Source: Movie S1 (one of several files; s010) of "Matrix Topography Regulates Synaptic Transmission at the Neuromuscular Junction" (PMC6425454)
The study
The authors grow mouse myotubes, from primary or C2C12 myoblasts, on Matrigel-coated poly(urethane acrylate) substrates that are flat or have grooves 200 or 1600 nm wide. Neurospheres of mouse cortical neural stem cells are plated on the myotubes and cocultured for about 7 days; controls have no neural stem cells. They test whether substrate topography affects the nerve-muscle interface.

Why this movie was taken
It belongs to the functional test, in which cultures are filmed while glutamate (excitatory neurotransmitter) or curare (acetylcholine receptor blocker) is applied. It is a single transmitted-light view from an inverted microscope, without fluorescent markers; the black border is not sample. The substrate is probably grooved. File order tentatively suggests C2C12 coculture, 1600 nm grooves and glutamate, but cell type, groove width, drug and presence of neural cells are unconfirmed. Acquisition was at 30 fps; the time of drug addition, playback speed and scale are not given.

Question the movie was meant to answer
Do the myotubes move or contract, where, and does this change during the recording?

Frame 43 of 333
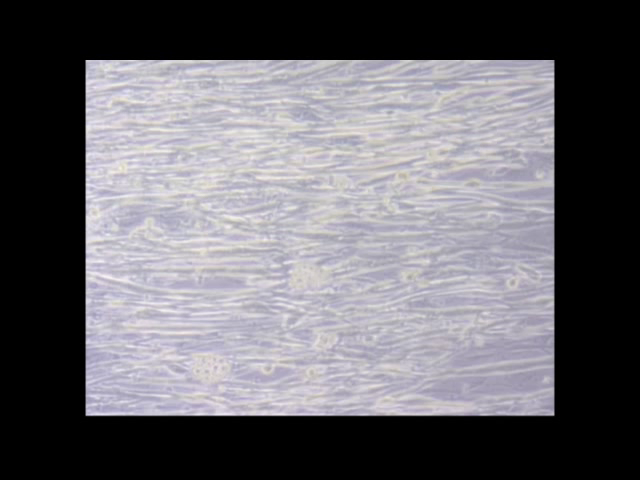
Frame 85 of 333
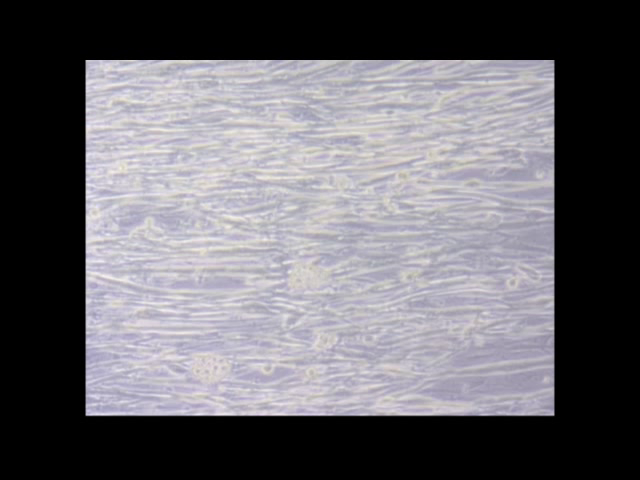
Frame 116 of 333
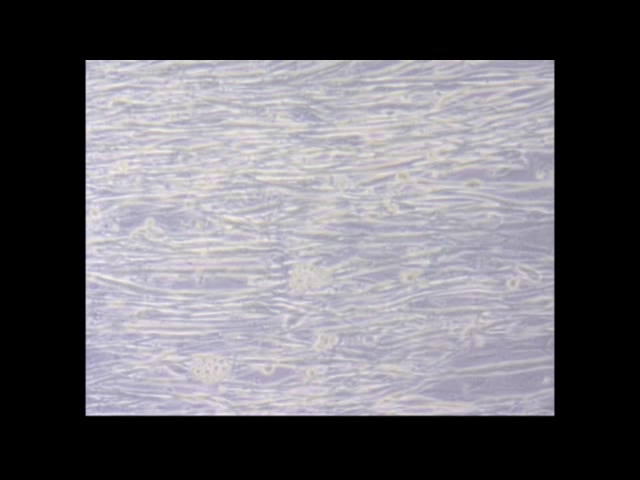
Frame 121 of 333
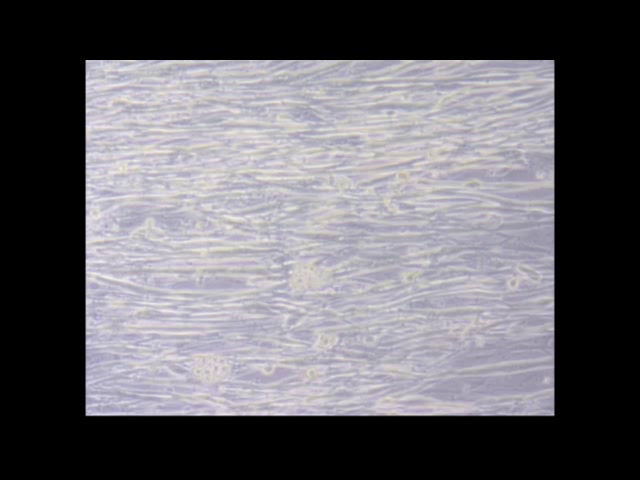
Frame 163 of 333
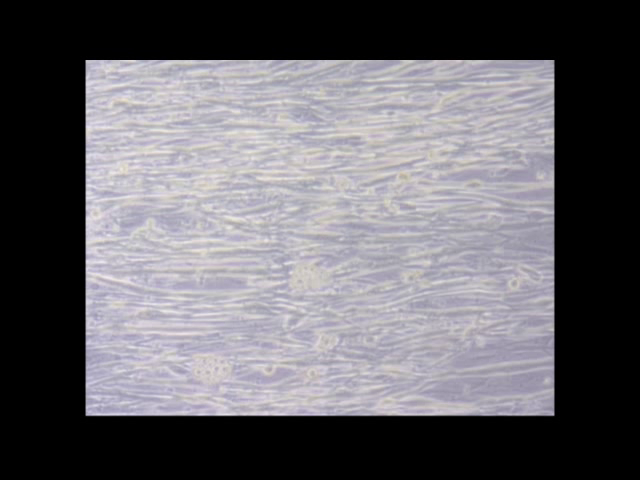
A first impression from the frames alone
The sites fall silent one after another but resume close together, about 2.7 s after the whole-sheet jump. Seen: the myotube end stops after frame 36, the edge fibres after 48 and the strand after 102. All three resume within about 41 frames of each other, at 220, 238 and 197 respectively. Before the jump at frame 115 there are five logged contractions in 114 frames; from 197 to the end there are twelve in 137 frames. Inference: staggered stopping followed by clustered restarting suggests a field-wide change in excitability, such as a drug arriving by diffusion, a mechanical disturbance or a network burst, more than independent pacemakers. The order of resumption could reflect arrival time or sensitivity. Silence began before the jump, so only the resumption could follow from it. The recording is short and contains one pause, so chance remains possible.

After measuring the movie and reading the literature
Three twitching muscle spots share a three-second pause
In one short film of cultured mouse muscle fibres, the three strongest twitching spots are all still for about three seconds around the likely moment of glutamate addition and then restart, but the pause did not recur in two sister films and could be a chance lull.

Two things limit this finding. No vehicle addition or long baseline exists, and the pause did not recur in 2 of 2 other C2C12 glutamate films opened.

The movements themselves are as the first reader described. After removing drift, three of three sites stop and restart: the oblique strand 102/197, the myotube end 36/220 and the edge fibres 48/238, with five strong contractions before and twelve after. Between frames 120 and 192 they change no more than quiet patches do. Compression is heavy, about five distinct images per second, but refreshes continue through the gap. Weak isolated changes elsewhere at 139 and 169 show that the field is not wholly still.

The inference is much weaker. Sites that twitch once or twice cannot show sequential silencing. When each site's train is shifted at random, restarts are tighter than stops in 49% of trials, and a restart span of 41 frames or less has P=0.16. A fourth site restarts at 272, widening the span to 75 frames. Only the shared 112-frame gap is unusual, P 0.001-0.037, chosen after the fact. The event rate does not rise significantly: 1.47/s before the jump, 1.64/s over all the time after it (P=1.0), or 2.63/s from the restart (P=0.33). Another film, s009, has a 72-frame lull away from its jump.

The paper supplies the likely event at frame 115. The film's 11.1 s length and its jump at 3.8 s match Figure 8D, C2C12 on 1600 nm grooves, with glutamate marked at about 3.7 s. A pause on adding fluid is known: in another nerve-muscle co-culture diluent alone stopped contractions, which then recovered. I put a chance lull at about 50% and an addition-caused pause at about 40%. The strand's last event ends only 0.4 s before the jump, within ordinary intervals, so timing excludes neither. Cause and mechanism are untested.

The more useful by-product is about counting. The published panel shows contractions almost throughout 4-6.5 s, where the strong sites are still. The stated rule counts any positive change in displacement, and no drift correction was found in the text. Applied to raw images, that rule raises the score in five of five quiet patches from 33-50% to 75-92% in the still interval; after registration they score 33-50% in both periods. Drift alone can therefore mimic a response in this file. Whether it did so in the published plot is inference, because the authors' regions and tracker are unknown.

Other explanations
1. Pause caused by adding solution (fluid disturbance, temperature, mixing delay), followed by recovery with or without glutamate drive: about 40%. For: timing; drift starts at the jump; PMC7599749 shows that diluent alone stops contractions immediately. The strand's last event ends 12-13 frames before the jump, within early pooled onset gaps of up to 30 frames, so this lead time does not exclude it. Against: 0 of 2 sister glutamate movies pause after their jumps; s009 sites start at 97, 109 and 121 after a jump at 78, and s008 keeps twitching; no vehicle control; no significant later rate rise.
2. Specific glutamate effect (inhibition, then excitation): about 6%. Same evidence against, and nothing separates it from rival 1.
3. Codec, focus or drift artefact hiding contractions: about 4%. Refreshes continue through the gap, motion is local and returns to one resting template; quiet patches unchanged.
4. Restart order as diffusion front: cannot be tested; pipette position unknown.
5. Network burst: strand and left strand move together, perhaps as one cell or mechanically; other sites are not synchronous.

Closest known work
PMC7599749 (opened): human myotube / rat spinal explant co-culture. Adding diluent or medium immediately stops all contractions; controls are contracting again at 1 min; with L-glutamate frequency exceeds controls. Same: stillness around addition, then restart. Differs: a continuously beating network, complete stop, minutes, vehicle controls, n=12; here three sparse sites in one 11 s film, seconds, mouse C2C12, no vehicle.
PMC6444989 (opened): mouse rings with ESC motor neurons; glutamate triggers twitching, curare stops it; no pause in the passages read.
PMC6425454 (source, opened): reports increase, not pause.
PMC7190368, PMC4605379: search listings only.
Left as new: only the seconds-scale pause in one film, and the drift sensitivity of the published counting rule here.

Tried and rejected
Whole-frame registration was diluted by the black border; redone on the crop. Frame differencing mixes codec refresh with motion; replaced by state traces. Stops as codec refreshes: rejected. s004 as the same field: rejected by eye. My earlier draft said the rate rose after the restart; the tests do not support it, so it is withdrawn, and the addition effect was lowered from about 60% to 40%. Positive control: the tile measure shows s011 active in 100% of samples before curare and 20% after. s022 is nearly blank, but sampled every 4th frame at smaller size, so only a rough negative control.

